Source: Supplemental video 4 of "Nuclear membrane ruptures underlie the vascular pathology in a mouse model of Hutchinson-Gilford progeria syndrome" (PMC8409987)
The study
The authors use cultured mouse aortic smooth muscle cells (SMCs; immortalized line ATCC CRL-2797) and progeria mice to ask how nuclear lamina proteins (progerin, prelamin A, lamin B1) affect the cell nucleus and cell survival. Lamins are expressed from doxycycline-inducible constructs.

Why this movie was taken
It is a live-imaging record of SMCs made to express increased amounts of lamin B1. Green is GFP with a nuclear localization signal (Nuc-GFP), which marks the nucleus; grey is the transmitted-light (DIC) image of the cells, superimposed. Single panel, one field. In the general methods, live imaging was on a confocal microscope at 37°C with a 20× objective, composites of 10 z-sections (1 µm), every 10 min for 24 h; whether these timings apply to this 224-frame file is not stated, and no clock is printed. Whether these cells also express progerin or prelamin A is not stated. Scale bar 20 µm.

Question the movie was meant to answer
What do the nuclei of SMCs expressing increased lamin B1 look like over time, and does their appearance change?

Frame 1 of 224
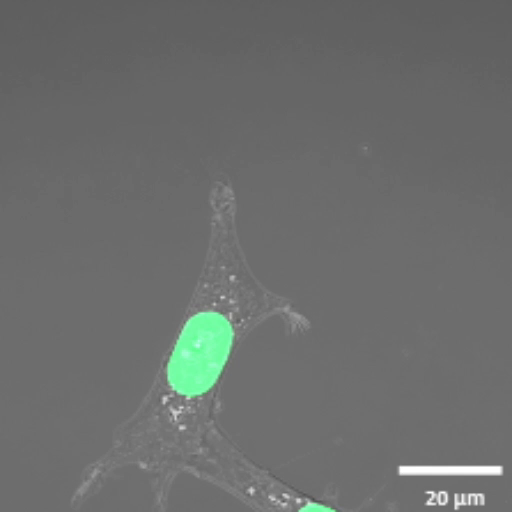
This smooth muscle cell is spread, attached and pulling on its substrate, and its nucleus is intact at the start. Nuc-GFP is continually imported through nuclear pores and stays inside only while the envelope is sealed, so it reports both nuclear shape and barrier integrity. Here it fills a smooth oval about 17 µm long and 10 µm wide, with no blebs and no visible signal in the cytoplasm, although the flat, probably saturated signal could hide faint leakage or internal detail.

Beneath the envelope lies the lamina, a meshwork of A-type and B-type lamins that supports the membranes against cytoskeletal force. In other work, progerin or a shortage of lamin B1 weakens nuclei and favours rupture. The movie asks how nuclei with increased lamin B1 hold their shape as the cell moves; lamin B1 itself is not labelled.

Mechanical load is likely: concave edges stretch between adhesive tips, one process ends in a fan of fine fibres, probably retraction fibres, and the nucleus is elongated along the cell's main axis. Granules, perhaps lysosomes or lipid droplets, cluster at both nuclear poles. A second Nuc-GFP-positive nucleus, probably a neighbour's, lies along the lower process, only partly in view.

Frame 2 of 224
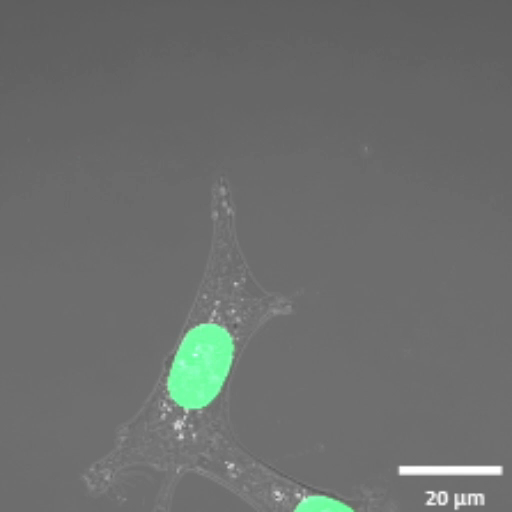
The cell repositions its nucleus toward the broad lower end while remodelling its adhesive tips. The nucleus slides about 2.4 µm along the cell's long axis as the debris on the substrate stays put, so this is real movement and not stage drift. The granule cluster beneath it travels a similar distance, which suggests the central cytoplasm moves with it. Actomyosin flow, or microtubule motors coupled through LINC complexes, are probable drivers, but neither is labelled.

The nucleus keeps its size, outline and pattern of internal spots, and no Nuc-GFP appears in the cytoplasm, so the envelope carried this displacement without visible deformation or leakage.

At the side process the fibre fan has given way to a blunt, shorter tip, fitting retraction, while the upper tip has narrowed from a rounded, ruffle-like end. The second nucleus shifts upward into view, opposite to the first, so the two draw closer; whether they belong to separate cells remains unclear.

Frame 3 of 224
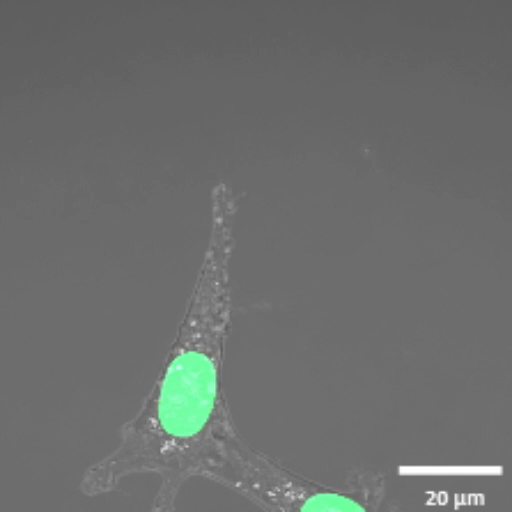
The cell is pulling in its side process and shifting its body toward the broad lower end. The side adhesion has let go, leaving a faint trace on the substrate, probably retraction fibres or membrane residue. The edge it held out in a concave arc has collapsed against the cell, and the upper arm is now a narrow, lumpy, granule-filled taper, as expected when released membrane and cytoplasm gather up. This arm looks like a developing tail, though its tip remains nearly in place and the lower foot has advanced little.

The nucleus travels about 6 µm, more than twice the previous step, and turns slightly to line up with the taper. Losing the sideways anchor probably let actomyosin tension draw it along, and the granules below it move the same way. The nucleus remains a smooth oval with no bleb or visible Nuc-GFP leakage, despite the cell edges now lying close along its upper flanks. The second nucleus shifts sideways by roughly 2 µm.

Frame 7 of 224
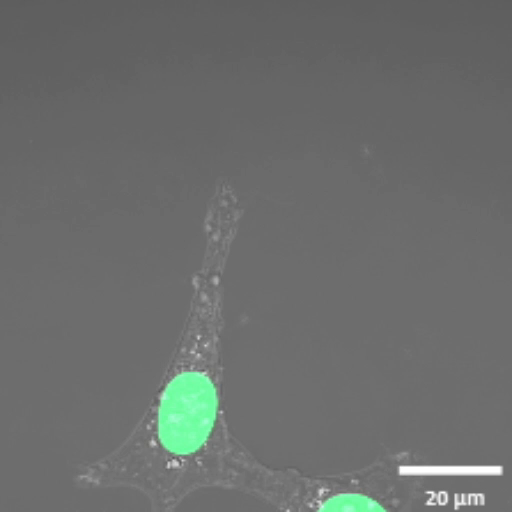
The first nucleus is settling into the broad, anchored part of the cell. It advances nearly 3 µm in the first step, about 1 µm in the next, then stops. This fits a pull that faded once tension rebalanced, probably as actomyosin forces from the lower feet and the tail evened out. It also leans toward the side foot and swings back, so it turns as a whole body. Its oval stays smooth and close to its original size, with no bleb or visible cytoplasmic Nuc-GFP.

The tail is still attached. Its tip briefly sends out fine fibres, then becomes a granular club, while two rounded bulges form midway, probably cytoplasm collecting in a thinning arm.

Beside the second nucleus, an extending process pulls a new concave edge taut. That nucleus and its granules shift nearly 4 µm the same way, so the earlier approach of the two nuclei has reversed. Separate polarity would suit two cells, but no boundary is visible.

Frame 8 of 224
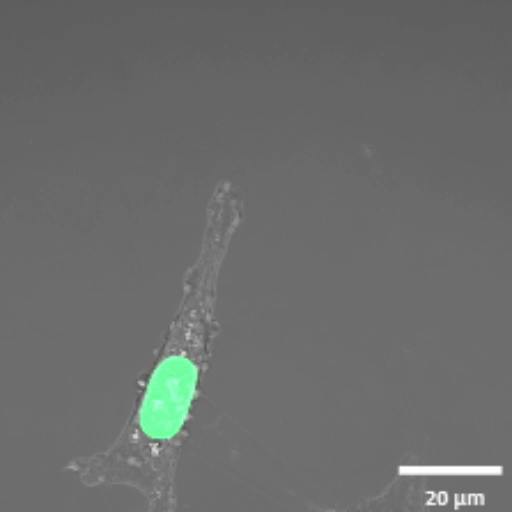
The broad link between the two nucleated regions has given way, and the first cell recoils from it. Fine threads now cross the bared substrate, probably retraction fibres, while the second nucleus leaves the field. This supports two separate cells, though whether they had been joined by adhesion or by a cytoplasmic bridge is unclear. The balance inferred earlier was temporary.

The first nucleus moves nearly 5 µm away from the lost link and back toward the tail, carrying its polar granules along. The tail tip and side foot hold, so their tension probably drew the cell into a narrower spindle. Small rounded protrusions now line its flanks, perhaps blebs or slack membrane.

The nucleus narrows from about 11.5 to 9 µm, with little change in length, and tilts along the new cell axis. Lateral squeezing, or thickening as the cell body contracts, could explain this. Its contour stays smooth, with no nuclear bleb or visible Nuc-GFP leakage, so the envelope appears to tolerate the abrupt change in load.

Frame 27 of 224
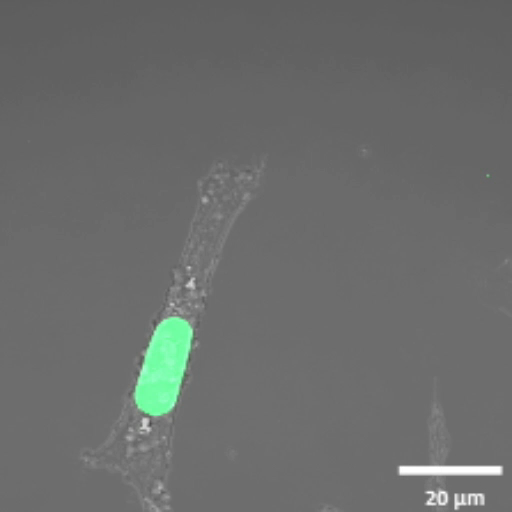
The cell re-forms an anchor at its upper end and stretches into a longer spindle, drawing its nucleus that way. The upper arm, which I called a tail, widens into a ruffled, fibre-edged end and advances several micrometres, so my trailing-end reading no longer holds; its polarity is probably shifting. The side foot holds but shortens, and the bulges along the upper arm largely smooth out, fitting slack membrane taken up as tension returns.

The nucleus moves about 6 µm toward that end, in small steps with brief backward slips. As it goes it lengthens from about 17 to 20 µm and narrows from about 9 to 8.5 µm. Its projected area rises by only about a tenth, suggesting it is mainly reshaped, probably by actin cables squeezing its sides. This slow, smooth strain, without a nuclear bleb or visible Nuc-GFP in the cytoplasm, suggests a lamina that deforms without visible failure, though without a control cell this cannot be credited to lamin B1.

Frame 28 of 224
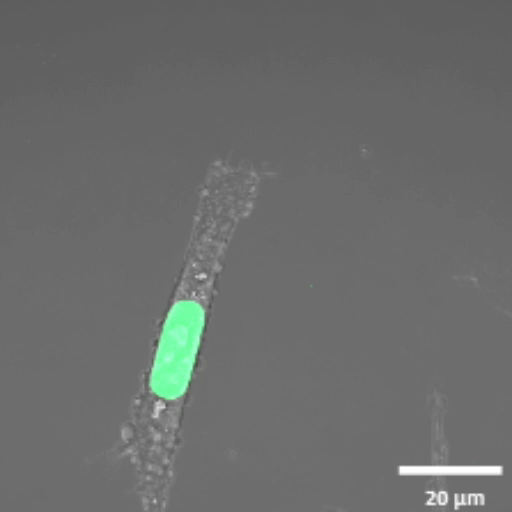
The cell loses its side foot and recoils into a straight, narrow spindle, repeating on a smaller scale the release that followed loss of the broad link. The foot's concave edge is gone, leaving faint threads on the substrate, probably retraction fibres, and a rounded bulge has formed at its base, perhaps a bleb or slack membrane.

The nucleus shifts about 4 µm toward the upper end, a fast step compared with its recent slow drift. The granules below move just as far, but those above move only about 2 µm, and the upper end does not advance. The cytoplasm ahead is therefore probably being compressed by contraction from below. The upper arm fits this, turning from smooth-edged and streaked to lumpy and granular, with its outer corner partly withdrawn.

The nucleus keeps its length of about 20 µm and narrows only slightly, to about 8 µm. With no nuclear bleb or visible Nuc-GFP leakage, its envelope appears to withstand this second sudden release.

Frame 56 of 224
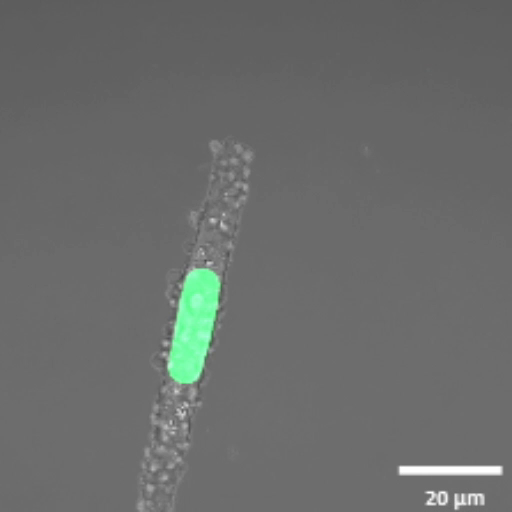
The cell starts to migrate toward its upper end, then stalls, and its surface becomes increasingly blebbed. The upper end advances about 4 µm and puts out fine fibres, while the nucleus travels about 11 µm the same way. The fibres then disappear and the tip becomes a cluster of rounded bulges. The nucleus slides back about 8 µm, then creeps up roughly 2 µm, so the shift in polarity I inferred was not sustained.

Rounded, partly clear bulges persist and enlarge along the flanks without a new recoil, favouring true blebs over slack membrane. They probably reflect high cortical contraction with weakening adhesion, though early cell stress is possible.

The nucleus changes little during the advance, then lengthens from about 20 to 23 µm while its width stays near 8 µm. Its projected area therefore grows by more than a tenth, so sideways squeezing alone does not explain the lengthening; stretching along the spindle or slow nuclear growth could contribute. Blebbing is confined to the cell surface: the nuclear contour stays smooth, without visible Nuc-GFP leakage or the shrinkage expected of a condensing, dying nucleus.

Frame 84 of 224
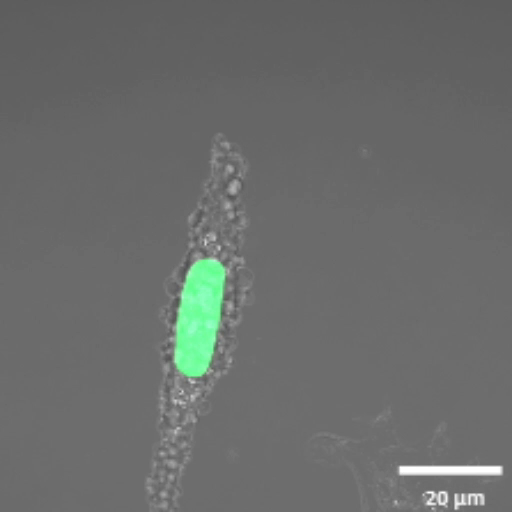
The cell has stopped travelling and keeps blebbing in place, while its body thickens around the nucleus. Individual bulges swell and vanish as others form elsewhere along the flanks. This turnover strengthens the bleb reading and suggests a working cycle in which pressure detaches membrane from the cortex, then actomyosin pulls it back. A brief thin protrusion beside the lower nucleus gives way to a blebbed shoulder, as if a new side adhesion failed to hold. The upper end tapers to a point, and granules above the nucleus lie closer to it, so cytoplasm is probably gathering centrally.

The nucleus ends within about 2 µm of where it began and stays near 23 µm long. Its width rises from about 8 to 9.5 µm while the side protrusion is out, then falls back to about 8.5 µm as the protrusion is lost. A brief sideways pull or flattening could explain this. The contour stays smooth, without visible Nuc-GFP leakage or condensation, despite sustained blebbing.

A thin, fibre-edged lamella enters nearby late on; whether it belongs to the earlier neighbour is unclear.

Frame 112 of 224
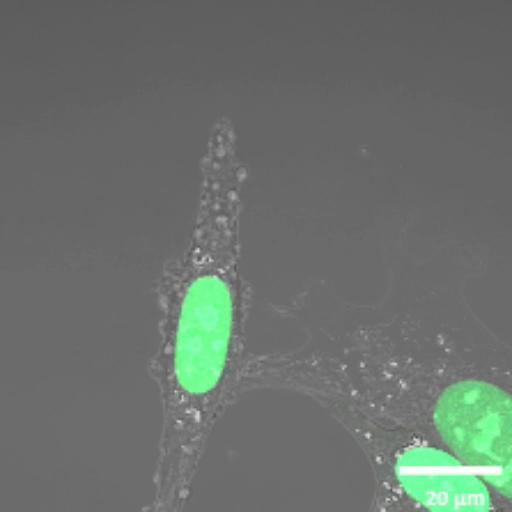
The blebbing cell is contacted by a migrating neighbour and starts to settle and spread. The neighbour advances behind its lamella, granules and nucleus following, until its process meets the first cell beside the lower nucleus, around frame 105. There it broadens into a taut, concave-edged link, probably carrying tension. Blebs fade around the link and below the nucleus but persist on the far flank, while the upper arm slims and extends about 3 µm. Cortical pressure is therefore probably easing locally, which weakens my stress reading.

The first nucleus barely moves before contact, then shifts about 3 µm toward the contact level. It widens from about 8.5 to 10.5 µm while keeping its length. About half of this comes before the neighbour touches the cell, so spreading after contact cannot be the whole cause; slow nuclear growth could contribute. Its contour stays smooth.

Two other nuclei differ in Nuc-GFP brightness, favouring separate cells. The dimmer one is broad and shows bright patches, perhaps nucleoli. Faint signal near the brighter one could be cytoplasmic GFP, but rupture cannot be inferred.

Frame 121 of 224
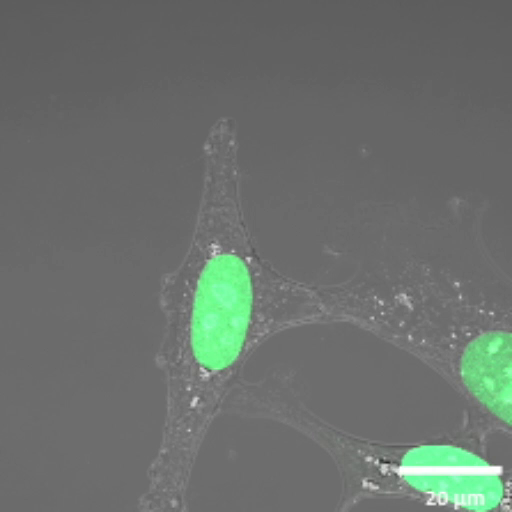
The first cell loses its contact with the neighbours, blebs again beside it, then builds a new contact and spreads. As the old link thins and detaches, blebs return beside the nucleus and along the lower process, and the nucleus slides about 3 µm toward the upper end, fitting loss of a sideways anchor. The gap opening between the neighbours shows that they are separate cells, so the old link probably included processes from both.

The cell then extends a short protrusion beside its nucleus, which joins the dimmer-nucleus neighbour and widens into a taut, concave-edged sheet. The brighter neighbour's process meets it lower down. Within about three frames blebs fade along most of the body, persisting in patches on the far flank and lower end. Blebbing near the link thus tracks poor anchorage. The upper arm, however, keeps smoothing even while the link is lost, so contact is not the sole control.

The nucleus narrows by about 1 µm during detachment, then shifts about 4 µm toward the new link and widens to about 11 µm at nearly constant length, probably flattening. Its contour stays smooth, with no visible Nuc-GFP leakage.

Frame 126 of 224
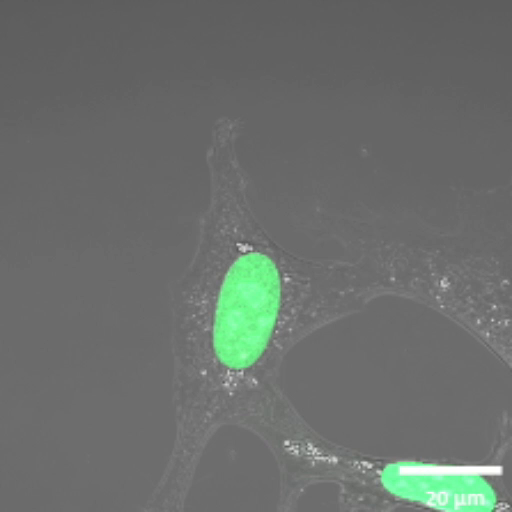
The first cell consolidates its contacts with both neighbours and calms its surface. The blebs left on the far flank and lower process disappear, leaving smooth margins, while the blunt upper tip becomes fine and fibre-edged. This strengthens the link between anchorage and reduced blebbing, probably because tension is spread over more attachments and local cortical pressure falls. Granules once concentrated at the nuclear poles also scatter around its sides, as expected in a flatter, wider cell body.

The nucleus moves about 5 µm toward the neighbours, slowing midway, and tilts slightly. Its length and width barely change and its contour stays smooth, without visible Nuc-GFP leakage.

The dimmer nucleus leaves the field while its cell keeps the upper link. The brighter neighbour broadens its process beneath the first nucleus and sends granules along it more than 10 µm, well ahead of its own nucleus, probably by microtubule transport or cytoplasmic flow. Faint signal in that process fits low cytoplasmic GFP, not proven rupture.

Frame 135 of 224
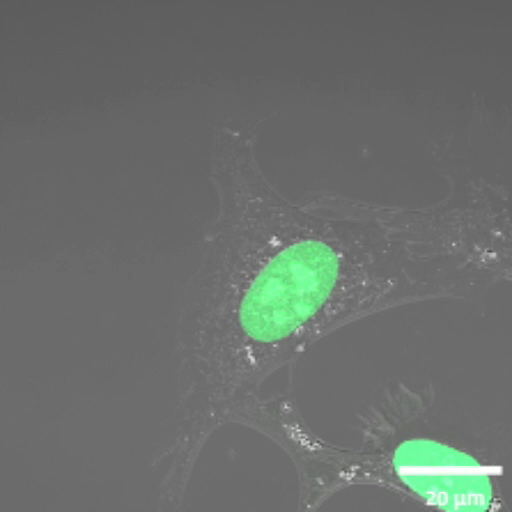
The first cell flattens further and reorients toward the upper neighbour. Its link to that neighbour deepens, its upper arm broadens and its outer margin becomes faint, fitting a thinner cell under sideways tension. Blebbing does not return, further supporting its association with poor anchorage.

The nucleus moves about 9 µm toward the link and turns roughly 30°, mostly early, aligning with the new pulling direction. It widens from about 12 to 13 µm with little change in length, so its projected area grows by about a tenth, as expected from compression by a flatter cell. Nucleoplasmic Nuc-GFP dims below saturation while internal patches, probably nucleoli, stand out. Flattening could spread the reporter over a larger area. Leakage is less likely because no cytoplasmic rise is visible, and bleaching is less likely because the dimmer neighbour's nucleus, which was not saturated, kept its brightness while in view. The contour remains smooth.

The lower contact begins to part: a gap opens briefly, closes, then returns wider. That neighbour finally extends a ruffled lamella beside its nucleus, which jumps about 5 µm the same way, suggesting it is repolarizing.

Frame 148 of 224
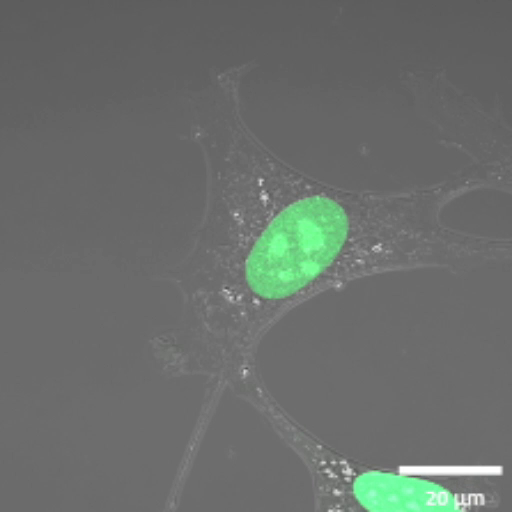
The first cell advances toward its upper end in two stages. Its upper arm extends about 12 µm early, then its tip holds while the nucleus follows about 8 µm, slowly at first and a little faster near the end. This fits a new adhesion serving as the front, with actomyosin pulling the cell body after it. Behind the nucleus, the broad lower leg narrows into a thin, taut tail, so the rear is probably under contraction. The granules move forward with the nucleus.

The lower contact did not part as I suggested: its gap closes and it stretches into a tapered strand. Small ruffled feet appear beside the first cell's rear, and late in this interval one carries faint Nuc-GFP like the lower neighbour's cytoplasm, which the first cell's cytoplasm lacks. They are therefore probably the neighbour's front, reaching past the strand. That neighbour's other ruffled lamella disappears and its nucleus shifts back toward the link, so its repolarization was brief. A hole opens and widens within the upper link, probably as the junctional sheet is pulled apart.

The first nucleus keeps its length and smooth contour through this migration, without visible Nuc-GFP leakage. As it drops below saturation, its bright patches coincide with bodies seen in transmitted light, supporting nucleoli.

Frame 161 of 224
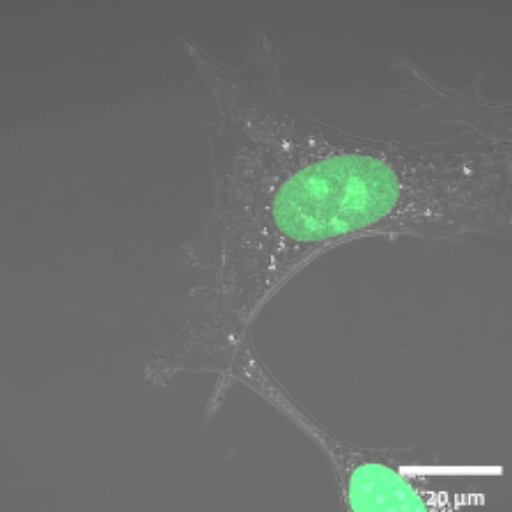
The first cell lets go of its rear and shifts toward the upper neighbour. Its thin tail holds at first, then detaches and shortens by nearly 20 µm over about ten frames, supporting the earlier view that the rear was under contraction. The front forks into two fine feet about 5 µm ahead. The hole in the upper link closes or passes out of view, leaving a broad sheet rather than the continued tearing I suggested.

The nucleus travels about 12 µm in uneven steps, the largest while the tail is shortening, and turns roughly 30°, mostly early, aligning with the link. Its nucleolus-like patches turn together, so the whole nucleus rotates. It ends against a thickened concave edge, probably an actomyosin bundle guiding it. It grows to about 25 by 15 µm in projection, and its nucleoplasmic Nuc-GFP dims roughly in proportion, fitting flattening. The contour stays smooth, without visible leakage.

The lower neighbour's strand thins but holds, and beyond it a small fan with faint cytoplasmic Nuc-GFP spreads beside the first cell's rear, so the neighbour is anchoring there. Its nucleus withdraws, then returns more steeply oriented along the strand, probably following shifting tension.

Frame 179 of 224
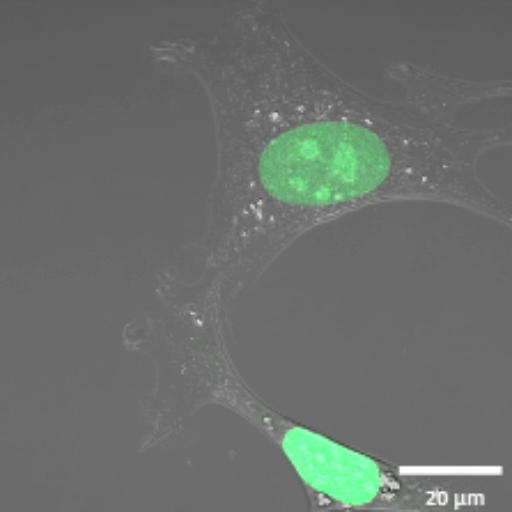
The first cell spreads and anchors at its upper end, so its nucleus follows about 7 µm and then settles. Most of this travel, and a turn of about 20°, comes early; afterwards the forefront fans out into a ruffled side foot and an arm that leaves the field. Tension is therefore probably rebalancing. The hole in the upper link reappears, so it had probably passed out of view, not closed. The nucleus broadens slightly, to about 16 µm, with a smooth contour. Its Nuc-GFP now dims more than this broadening accounts for, without a visible cytoplasmic rise. Slow loss of the reporter, by turnover or bleaching, is therefore likelier than leakage.

The lower neighbour pulls its nucleus into the base of its process. The process broadens into a larger fan, narrowing its junction with the first cell. The neighbour's nucleus becomes notched, with a rounded knob, and recovers a smooth oval; one margin then blurs for a single frame before the nucleus tapers into the process. Such reversible change fits mechanical squeezing rather than a persistent nuclear bleb. The faint GFP in its cytoplasm does not rise, so no burst suggests rupture, though the saturated nucleus could hide a small loss.

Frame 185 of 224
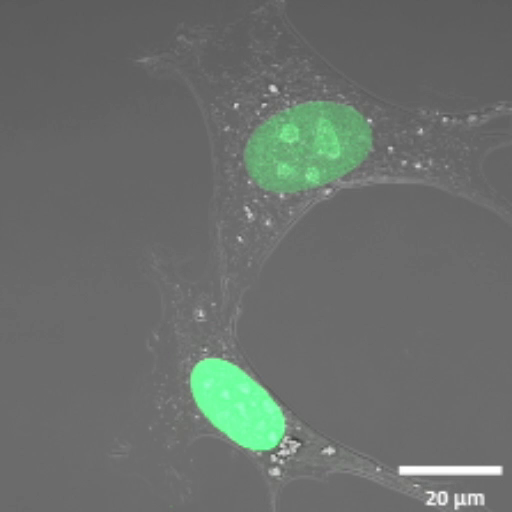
The lower neighbour migrates by drawing its nucleus through the narrow base of its process and into the broad fan beyond. This confirms that the fan is that cell's own front. The nucleus barely moves at first, then speeds up to about 6 µm per frame, covering roughly 22 µm, with the granule cluster close behind. The process behind it narrows into a tail, so actomyosin pull through LINC complexes or contraction from the rear probably drives the passage. The last two steps are the fastest, as the nucleus emerges from the neck, fitting lower resistance there.

The nucleus enters tapered, stretches to about 24 µm while narrowing to about 10.5 µm, then relaxes to a smooth oval about 22 by 12 µm. It therefore recovers from squeezing without a lasting bleb. The faint GFP in the fan stays at the level this cell showed before, with no burst, although saturation could hide partial loss from the nucleus.

The first nucleus drifts about 4–5 µm toward its upper end and tilts slightly, its oval unchanged. Its side foot loses its ruffle and sharpens to a point, suggesting partial retraction.

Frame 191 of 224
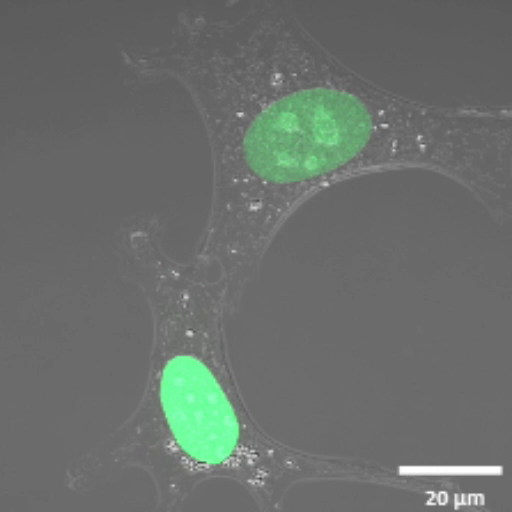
The lower neighbour settles after its nuclear passage and changes from a fan-shaped front to a multipolar shape. Its thin lamella withdraws into taut concave arcs between an upper ruffled foot and several lower feet, so contraction is probably pulling against a few remaining adhesions. The former tail stays attached.

The neighbour's nucleus shifts about 7–8 µm, nearly half of it in the first step, and turns roughly 20–25°, mostly early, to align with the upward process. The compact granule cluster opens into a crescent around the nucleus's rear pole, probably as the cytoplasm there widens once clear of the neck. The nucleus stays about 22 by 13 µm, with a smooth contour and no visible Nuc-GFP rise in the cytoplasm. Its recovered shape therefore holds through this turn.

The first nucleus moves only about 2 µm upward and keeps its oval. A small rounded clear area forms where the two cells meet, perhaps a gap between overlapping edges.

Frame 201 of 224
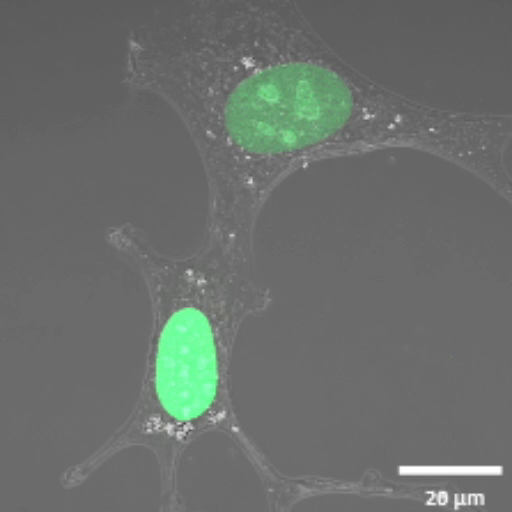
The lower neighbour resumes migrating toward the first cell, with its body moving forward as its rear contracts. The nucleus advances about 9 µm in small, uneven steps and turns roughly 25° in line with the process. Behind it, the cytoplasm draws into thin, taut legs whose feet hold, which suggests actomyosin pulling against lingering rear adhesions. The granules follow: some lag in a rear leg before most gather again close behind the nucleus.

At the front, the upper foot lengthens and a new ruffled protrusion appears on the opposite flank, then shortens without becoming dominant. The small clear area between the cells disappears as this region remodels, so it was temporary.

The first nucleus glides about 6 µm toward its upper end beside the thick, concave edge, so both cells move the same way and their link persists. Both nuclei keep smooth ovals, with no bleb or visible cytoplasmic Nuc-GFP rise; the neighbour's narrows only slightly, so earlier squeezing has left no visible lasting defect.

